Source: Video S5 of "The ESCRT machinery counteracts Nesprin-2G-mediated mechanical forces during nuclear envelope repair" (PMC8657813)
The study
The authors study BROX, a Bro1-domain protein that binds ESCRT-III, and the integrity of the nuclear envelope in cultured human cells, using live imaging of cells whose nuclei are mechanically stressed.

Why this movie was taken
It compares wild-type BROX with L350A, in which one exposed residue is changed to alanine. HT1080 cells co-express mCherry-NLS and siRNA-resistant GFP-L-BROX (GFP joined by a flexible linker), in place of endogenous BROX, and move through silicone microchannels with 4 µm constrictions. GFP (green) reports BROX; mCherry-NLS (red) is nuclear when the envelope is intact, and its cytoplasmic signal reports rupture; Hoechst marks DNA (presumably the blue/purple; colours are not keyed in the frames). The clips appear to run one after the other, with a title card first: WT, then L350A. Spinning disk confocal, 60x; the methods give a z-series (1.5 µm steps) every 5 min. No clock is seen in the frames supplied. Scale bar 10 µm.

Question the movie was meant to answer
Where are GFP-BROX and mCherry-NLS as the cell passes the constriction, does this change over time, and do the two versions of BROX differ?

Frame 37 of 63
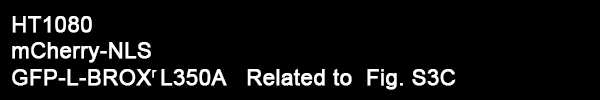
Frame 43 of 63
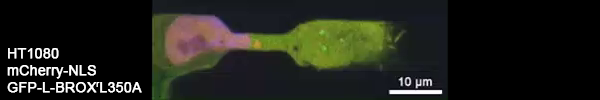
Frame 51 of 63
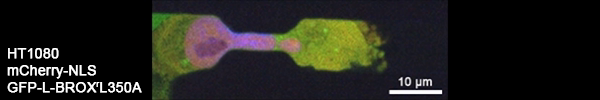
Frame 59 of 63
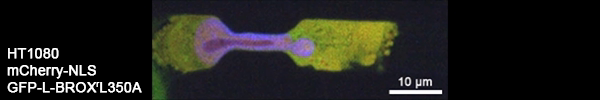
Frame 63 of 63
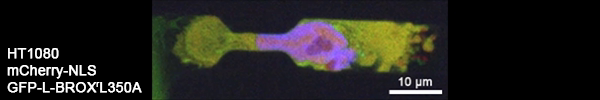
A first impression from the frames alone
Bulge becomes a chromatin shell around an mCherry-rich core, then turns ragged. Seen: by 61 the round bulge has a Hoechst-rich rim and a pinker centre and looks joined to the nucleus by a narrow region; by 63 it is a ragged Hoechst-rich mass. Inference: chromatin may enter along the membrane, held to it by tethers or BAF, while fluid nucleoplasm fills the core; rupture then drains the core and collapses the shell. The narrow neck could also make the bulge behave as a separate, micronucleus-like compartment.

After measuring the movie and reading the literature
DNA gathers at a nuclear blister's edge
In one squeezed cancer-cell nucleus, DNA came to lie mostly around the edge of a blister while the nucleus seemed to leak and refill repeatedly, and the last frame shows the blister packed with DNA but not clearly drained.

What could not be tested comes first. The movie has no z-series, no lamin, BAF or pore marker, and no FRAP. Three-dimensional shape, membrane attachment and cause are therefore open, and everything below concerns one cell.

The bulge starts as a small mCherry-rich, DNA-poor nuclear bleb, visible in the authors' Fig. S3C. Similar DNA-poor blebs appear in the WT clip and in microchannel clips of mmc4.

The reported shell is seen. By radial profile, Hoechst is higher near the edge than at the centre in 6 of 6 frames 57-62, by 1.2-1.4x, and in 9 of 9 sectors away from the neck in 59-62; the same test gives 0-1 sectors in frames 47-53. A coarser mask test is less favourable: edge exceeds core in only 2 of the 6 frames. The ring is uneven until about 61. The mCherry excess in the core is a few percent and absent at 61.

Why DNA lies at the edge is untested. Ordinary peripheral chromatin may suffice, but the parent nucleus is an imperfect comparison: its pale interior contains the nucleolus, and its neck is centre-high in frames 44-54.

Over the same period mCherry alternates. Nucleus and cytoplasm move oppositely at 16 of 16 steps, as leak and refill would give and lamp changes would not. The bulge moves with the nucleus at 14 of 14 steps, which does not fit an isolated micronucleus-like compartment. The bulge grows clearly at 7 of 7 refill steps and little or not at all at 7 of 7 leak steps. But DNA content rises at 5 of 7 leak and 6 of 7 refill steps, so the idea that leaking pulls DNA in is not supported.

At 63 the bulge is ragged and Hoechst-rich, as described. Draining is not clearly shown: nuclear mCherry rises and bulge mCherry stays above cytoplasm. Bulge mCherry does fall relative to the nucleus, from 1.17 to 0.94, so a brief rupture between frames, or crowding out by DNA, is possible.

The closed shell was found in 0 of 5 other movies, most of them weakly tested, and not in the WT clip; mmc4 shows one partial cap. No effect of L350A can be claimed.

The source paper mentions herniations but I found no account of this filling. The nearest paper opened, PMC13761373, already describes repeated rupture of blebs; PMC11883270 reports blebs as DNA-poor. What remains is edge-first filling to near-body density in one bleb: a new case of a known kind.

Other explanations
1) Ordinary edge heterochromatin as in the parent nucleus: about 40%, compatible with the best explanation. For: rear lobe is edge-high (frame 60: 153 vs 120). Against or confounded: its pale interior includes the nucleolus, and the neck is centre-high in frames 44-54, so the parent is not a clean match.
2) Projection, focus or thick-cup view: about 20%. Against: 6 of 6 frames with radial rim and none in 47-51. For: uneven rim, mask test 2 of 6, no z data.
3) Nucleolus as the pale core: about 3%; nucleoli are dark in mCherry, the core is not.
4) BAF or other tethers: cannot tell; no marker in this clip.
5) At 63, chromatin influx and pressing against the emerging nucleus: about 55%.
6) At 63, rupture with spill then fast refill: about 20%.
7) Lamp, exposure or bleaching causing the alternation: about 3%; nucleus and cytoplasm move oppositely at 16 of 16 steps. Focus shift changing the nucleus/cytoplasm mixture: about 10%.

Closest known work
Nearest: PMC13761373 (opened), blebs imaged with NLS-GFP rupture repeatedly at the same bleb, with 4.6 ruptures per bleb after VPA. Same: repeated leaks of a bleb-bearing nucleus. Different: no edge-first chromatin filling in the passages read.
PMC11883270 (opened): DNA density in blebs is about half of the body. Same: our early bulge is DNA-poor (0.66). Different: ours reaches about 1.0.
PMC12583611 (opened): chromatin leakage after rupture in confined migration, limited by nuclear actin; no bleb shell in the passages read.
PMC8657813 (source, opened).
PMC9617480 (not opened; search listing): lamin C, BAF and cGAS at ruptures.
Denais 2016 (PMC4833568) and Hatch and Hetzer 2016: recalled leads only; full text unavailable or id wrong. DNA herniation into blebs may already be described there.
What is left as new: edge-first DNA filling to near-body density during leak-like cycles, in one cell.

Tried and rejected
Leak-driven ratchet: Hoechst content (frames 48-62) rose at 5 of 7 leak steps (mean +3.8k units) and 6 of 7 refill steps (mean +2.8k); overlapping, so not supported. Draining at 63: not supported. Strict comparison to parent-nucleus edge: confounded by nucleolus, and neck centre-high in 44-54. Misplaced centres in the first profile: discarded, redone. Mask rim/core test: rim > core in 2 of 6 frames, reported as contrary evidence. Nuclear red vs cytoplasmic green steps: correlation +0.43, p 0.10, not conclusive. Duplicate frames and general saturation: none of concern. Searches found no chromatin-shell report among the listings, which is weak evidence of absence.

